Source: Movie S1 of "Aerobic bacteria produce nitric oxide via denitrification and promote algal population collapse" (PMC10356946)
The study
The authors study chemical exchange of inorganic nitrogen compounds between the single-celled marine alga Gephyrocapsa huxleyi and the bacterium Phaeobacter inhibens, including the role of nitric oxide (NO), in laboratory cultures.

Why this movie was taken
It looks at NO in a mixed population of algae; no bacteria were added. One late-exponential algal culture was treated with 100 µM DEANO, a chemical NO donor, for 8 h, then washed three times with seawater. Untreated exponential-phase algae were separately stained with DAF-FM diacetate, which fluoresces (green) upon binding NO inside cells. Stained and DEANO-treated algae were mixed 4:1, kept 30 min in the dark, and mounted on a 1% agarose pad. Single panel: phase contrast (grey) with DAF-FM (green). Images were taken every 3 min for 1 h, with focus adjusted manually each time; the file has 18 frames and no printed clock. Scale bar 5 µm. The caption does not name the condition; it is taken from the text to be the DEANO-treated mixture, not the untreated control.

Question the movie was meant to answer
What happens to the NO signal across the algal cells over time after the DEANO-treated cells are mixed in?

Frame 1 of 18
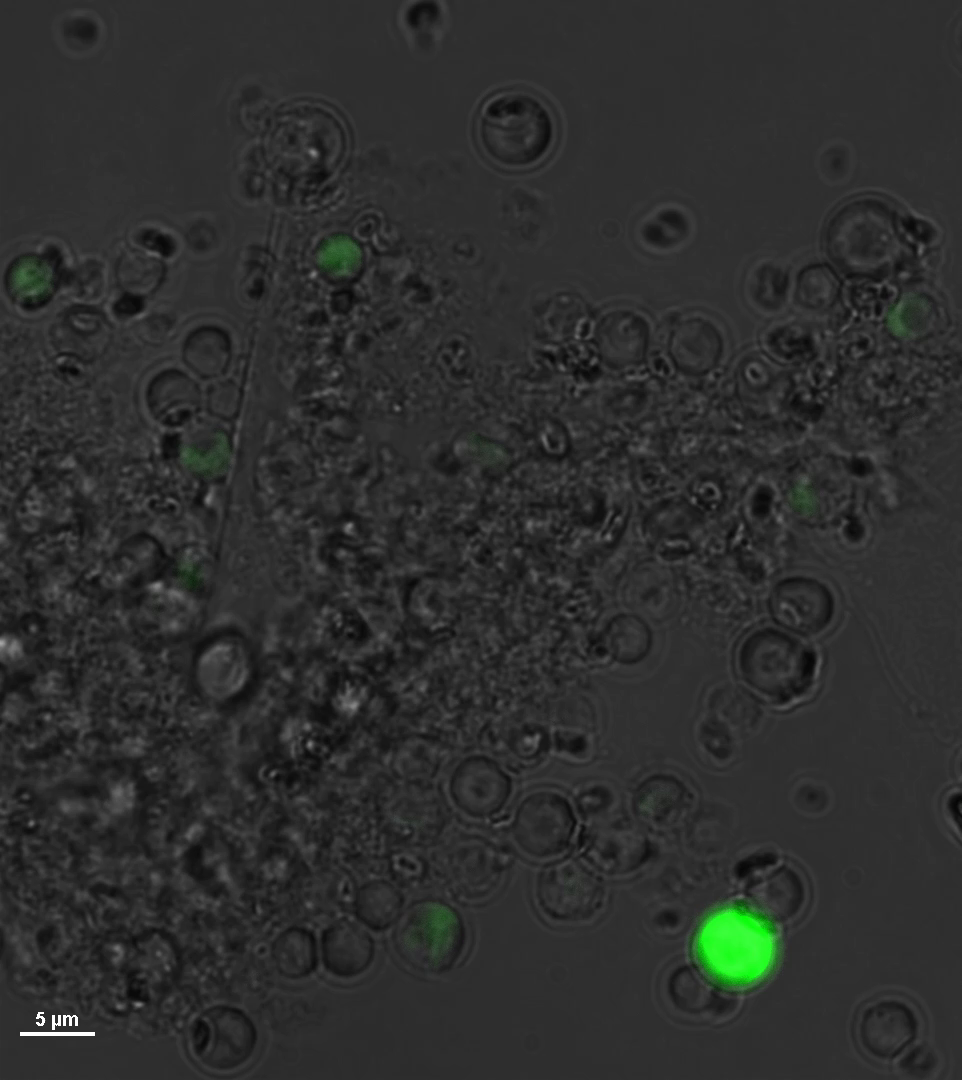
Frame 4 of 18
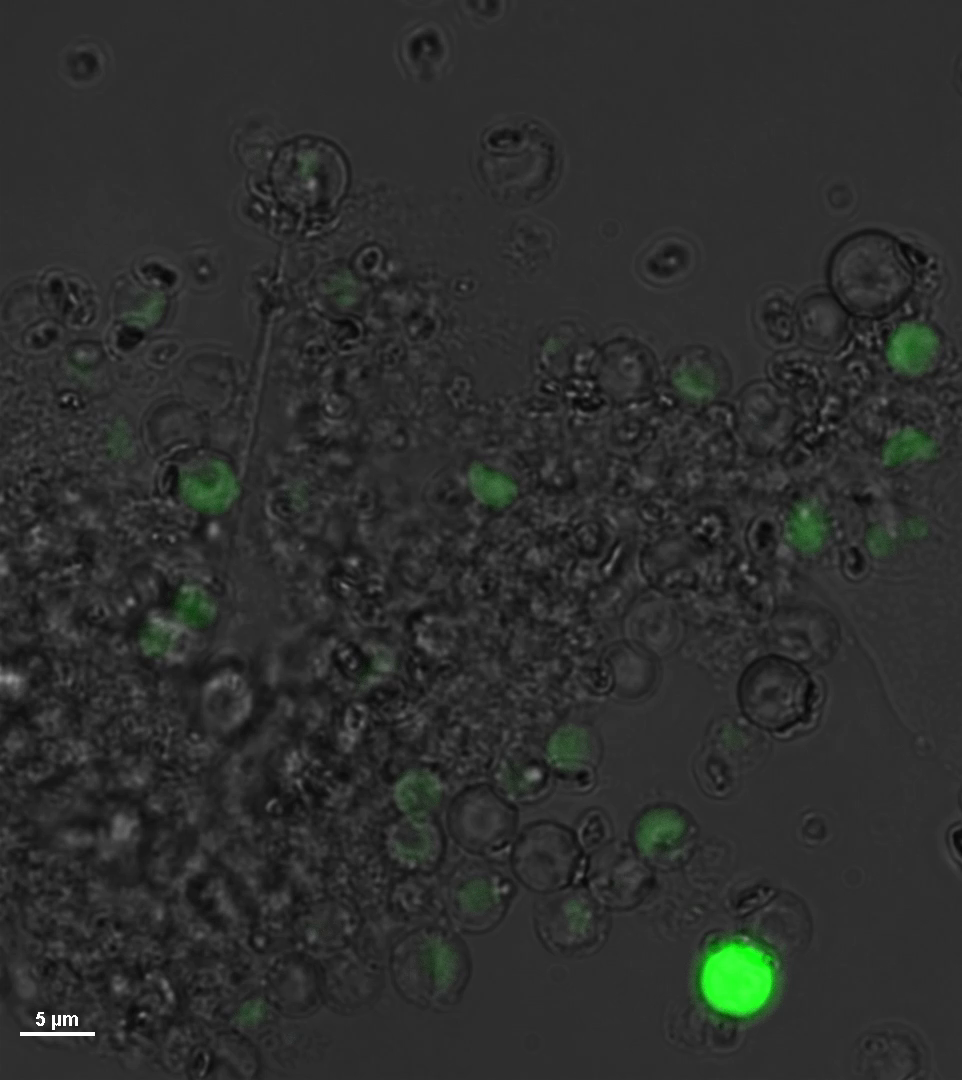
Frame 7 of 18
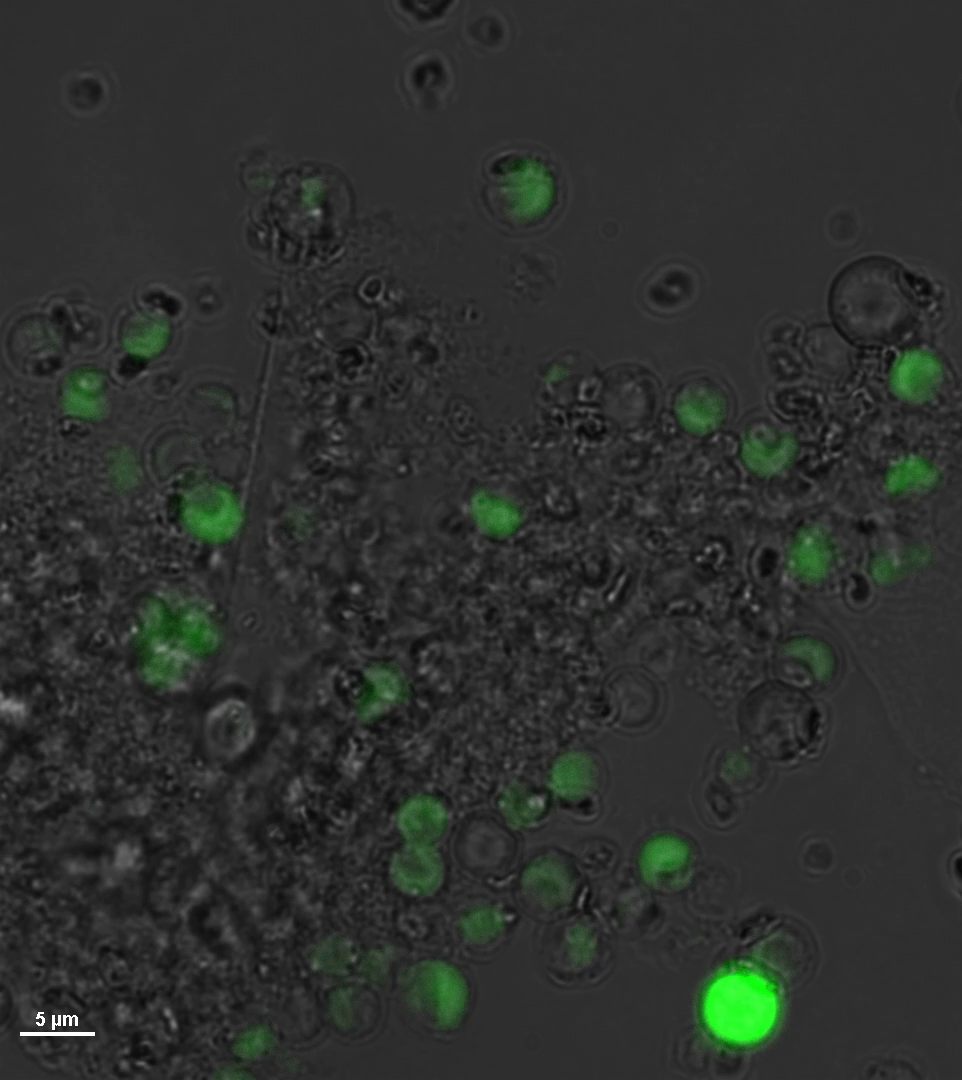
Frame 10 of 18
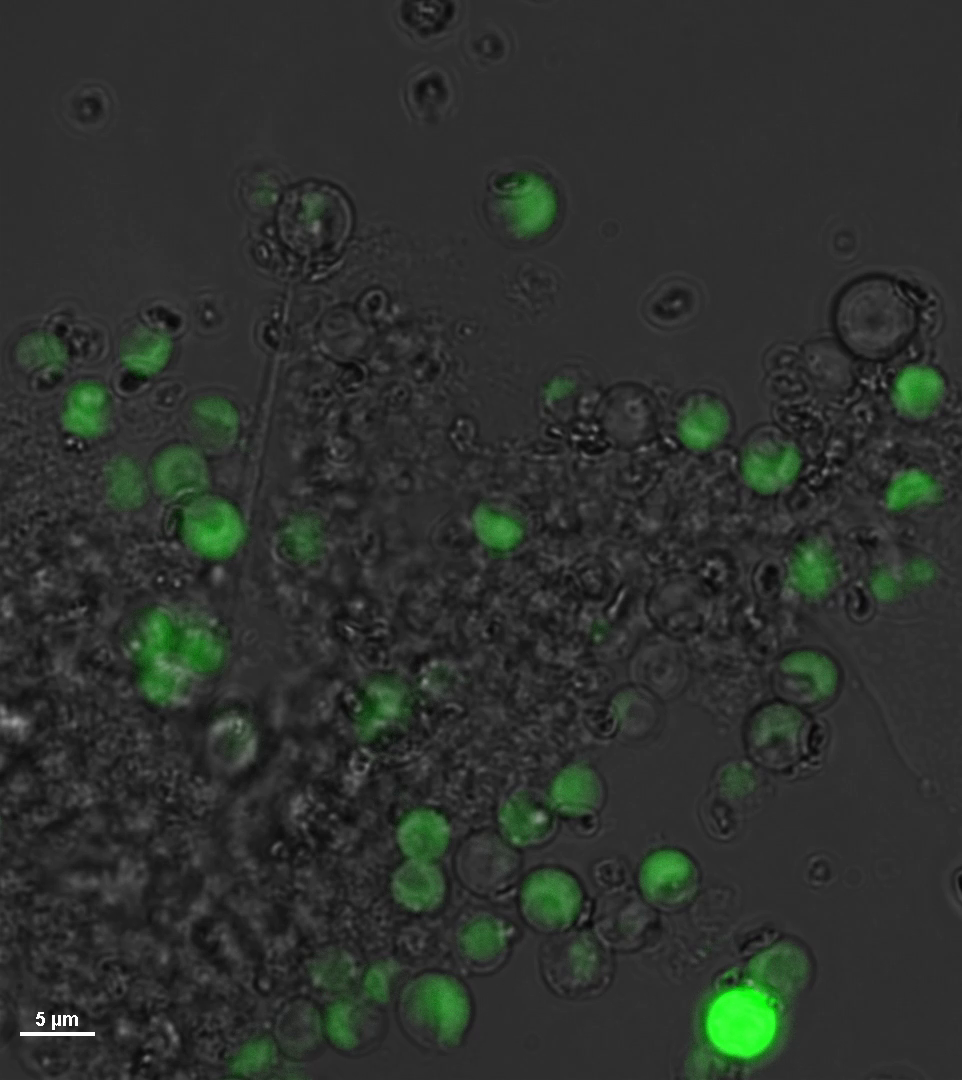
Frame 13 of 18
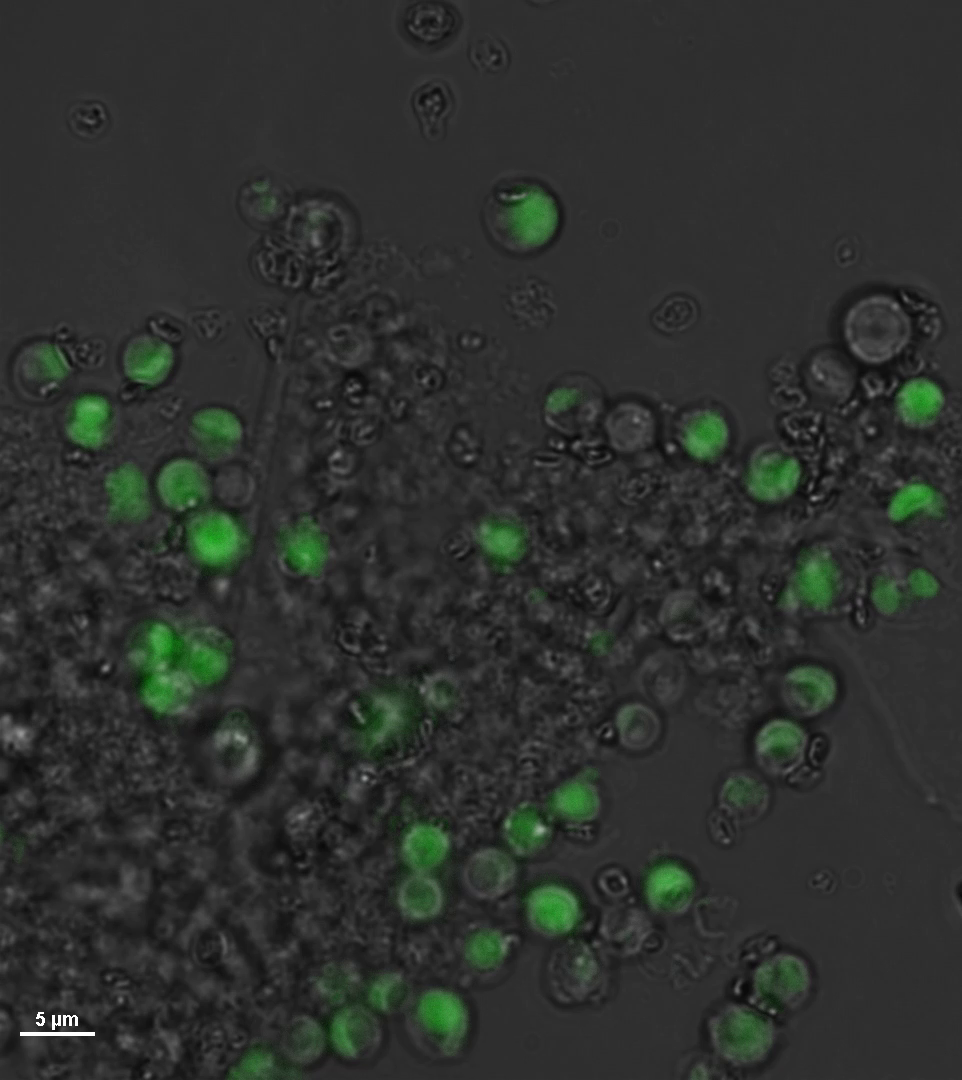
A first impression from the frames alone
Late algae rise steeply after a dark lag and overtake earlier responders. Seen: the lower-group alga is dark or nearly dark through about frame 5, then climbs steeply, and by about frame 10 looks at least as bright as the touching pair that lit up around frames 3-4. The solitary alga also stays almost dark, then brightens over frames 5-9. Known: a shared NO level with an irreversible dye should make all stained cells rise from the start, with slopes set by dye load. Inference: a lag, a steep rise and a change of rank are hard to explain by dye load alone. They suggest a switch within each cell, such as triggered NO production, exhaustion of NO scavenging, or a stress oxidant that activates the dye. Display clipping and refocusing could create part of the lag.

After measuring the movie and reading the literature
A few late-lighting algae catch up
In one field of algae the nitric oxide dye signal appears in different cells at different times; 12 of 40 start late and mostly stay dimmer, only 2 of those 12 end brighter than the typical early cell, and the clipped display prevents telling a real switch from a slow hidden rise.

What cannot be tested comes first. The movie is a clipped display of one field: every background pixel sampled is exactly zero. The other four fields and the control are not supplied, and nothing marks stained against treated cells. The cause of the timing differences is therefore untested.

What is seen is that algae do not become visible together. Of 40 measured regions, 12 stay dark through frame 5. Most later end dimmer than early cells (median 51 against 66), as low dye load would predict. Only 2 of the 12 finish above the median early cell: the two cells the first reader named. The lower-group alga climbs from nothing at frame 5 and passes both touching neighbours in its bright part, but over the whole cell it passes one and only ties the other. The solitary alga is steeper, reaching about 70% of its plateau by frame 7. In frames with matching bright-field focus both still go from zero to 54-68, so refocusing alone does not explain them.

Dye load alone on a shared time curve is also rejected for the whole pattern. Ranks reverse in 45 of 521 pairs; simulations with the measured noise never reach 45 in 1000 runs per setting. But one cell supplies 11 of those reversals and 13 of the 19 passing cells pass only one other, so the effect is concentrated in few cells.

The proposed switch is only one possible second property. If nothing is hidden below black, a true delay fits better than a graded reaction rate, clearly so in 9 of 34 cells. If 20 units are hidden, the graded model wins. A subtractive threshold, which could be either clipping or scavenging, does as well. The lower-group alga follows the same reversal of verdict. The solitary alga fits neither model, leaving it the best candidate for something abrupt; two other late cells are similarly steep. Onset does not follow position, so no front is visible.

Imaging light remains possible: most cells are dark at first despite 30 min of mixing. The paper's negative control argues against light alone, but cannot be inspected.

The source states that increasing numbers of cells become positive; Figs 2, 3, 4 and 6 do not plot single cells. Nearest opened work is bistable redox imaging in a diatom. What remains new is modest: staggered onset with catch-up in a few G. huxleyi cells. Raw data from all fields, the control, a reference dye and an NO scavenger would decide.

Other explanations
1. Cell-autonomous switch (triggered NO synthesis, scavenger exhaustion, oxidant burst), about 22% as the main cause. For: delay fits better if nothing is hidden below black; 3 late cells (1, 23, 27) are abrupt; onset shows no negative relation with later slope (rho 0.01, p 0.97). Against: graded fits win once 20 or more units are hidden; late cells mostly end dimmer (10 of 12 below the early median); ROI 35, the main example, is fitted better by the graded model when 20 units are hidden (residual 2.3 vs 4.0), though worse when none are (4.3 vs 2.8). Shorter rise times of late cells (4.9 vs 8.3 frames) are partly produced by clipping. Scavenger exhaustion is mathematically the same as a subtractive threshold.
2. Dye load plus clipping alone, <5% for the whole pattern: rejected by checks. It may still explain the 10 of 12 late cells that remain at or below the early median, since low dye load predicts late and dim (onset-plateau rho -0.60).
3. Refocusing alone, <5% for ROI 1 and 35 (matched focus); it adds common jumps and could make some of the 13 single-pair reversals.
4. Imaging light as main driver, about 10-15%. For: most cells are below display at frame 1 despite 30 min mixing in the dark. Against: the paper states that the no-DEANO control gave no NO signal, but it is not shown and does not exclude DEANO-dependent photosensitivity.
5. Late cells are unstained treated algae gaining leaked dye, about 5-10%: untestable here.
Rivals 1, 4 and 5 can coexist, so figures are not exclusive. A travelling front is not supported: onset vs position, distance and nearest neighbour all null (permutation p 0.20), though one field of about 35 cells is a weak test.

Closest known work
Nearest opened: PMC6682412. Live single-cell roGFP imaging in the diatom Phaeodactylum shows bistable chloroplast oxidation after H2O2, with sensitive and resilient subpopulations. Same: cell-to-cell heterogeneity in a stress readout. Differs: ratiometric reversible sensor, controlled dosing, other species, subpopulations within minutes.
What is left as new: only the description, in one field of G. huxleyi with DAF-FM, that onset is staggered and that a minority of late cells catch or pass earlier ones. No new mechanism is shown.
PMC10356946 (source, opened): same movie, rising number of positive cells, no single-cell kinetics.
PMC7865155 (opened): threshold-like bistable ROS response in Heterosigma, modelled with heterogeneous scavenging; ROS, sorted populations rather than tracked cells.
PMC6461841 (opened): DAF-FM in virus-infected E. huxleyi, mean fluorescence per cell by flow cytometry in the passage read.
PMC5670183 (opened): bulk DAF-FM fluorometry in Skeletonema.
Vardi 2006 (diatom NO stress surveillance, cited; likely the source's reference 48, by recall) could not be opened. The source says similar propagation was seen there, so it may hold related kinetics and could reduce what is new.

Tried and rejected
Refocus as sole cause for ROI 1 and 35. One shared curve scaled by dye load, with common clip. Spatial wave. Rise-time shortening as independent proof of a switch: partly built in by clipping. 'Late algae overtake' as a general rule: 2 of 12. My first, coarse fit favoured delay; a check favoured graded models; a check shows that the answer turns on the hidden pedestal, so neither is decisive. Fits with a 150-unit clip did not converge (RMSE 53) and are not used. The a check null at noise SD 8 gave up to 17 reversals, so small numbers of reversals are not evidence. The saturated bright cell (ROI 38, abrupt loss at frames 11-12), its attached neighbour 39 and ROIs 3 and 28 were excluded.

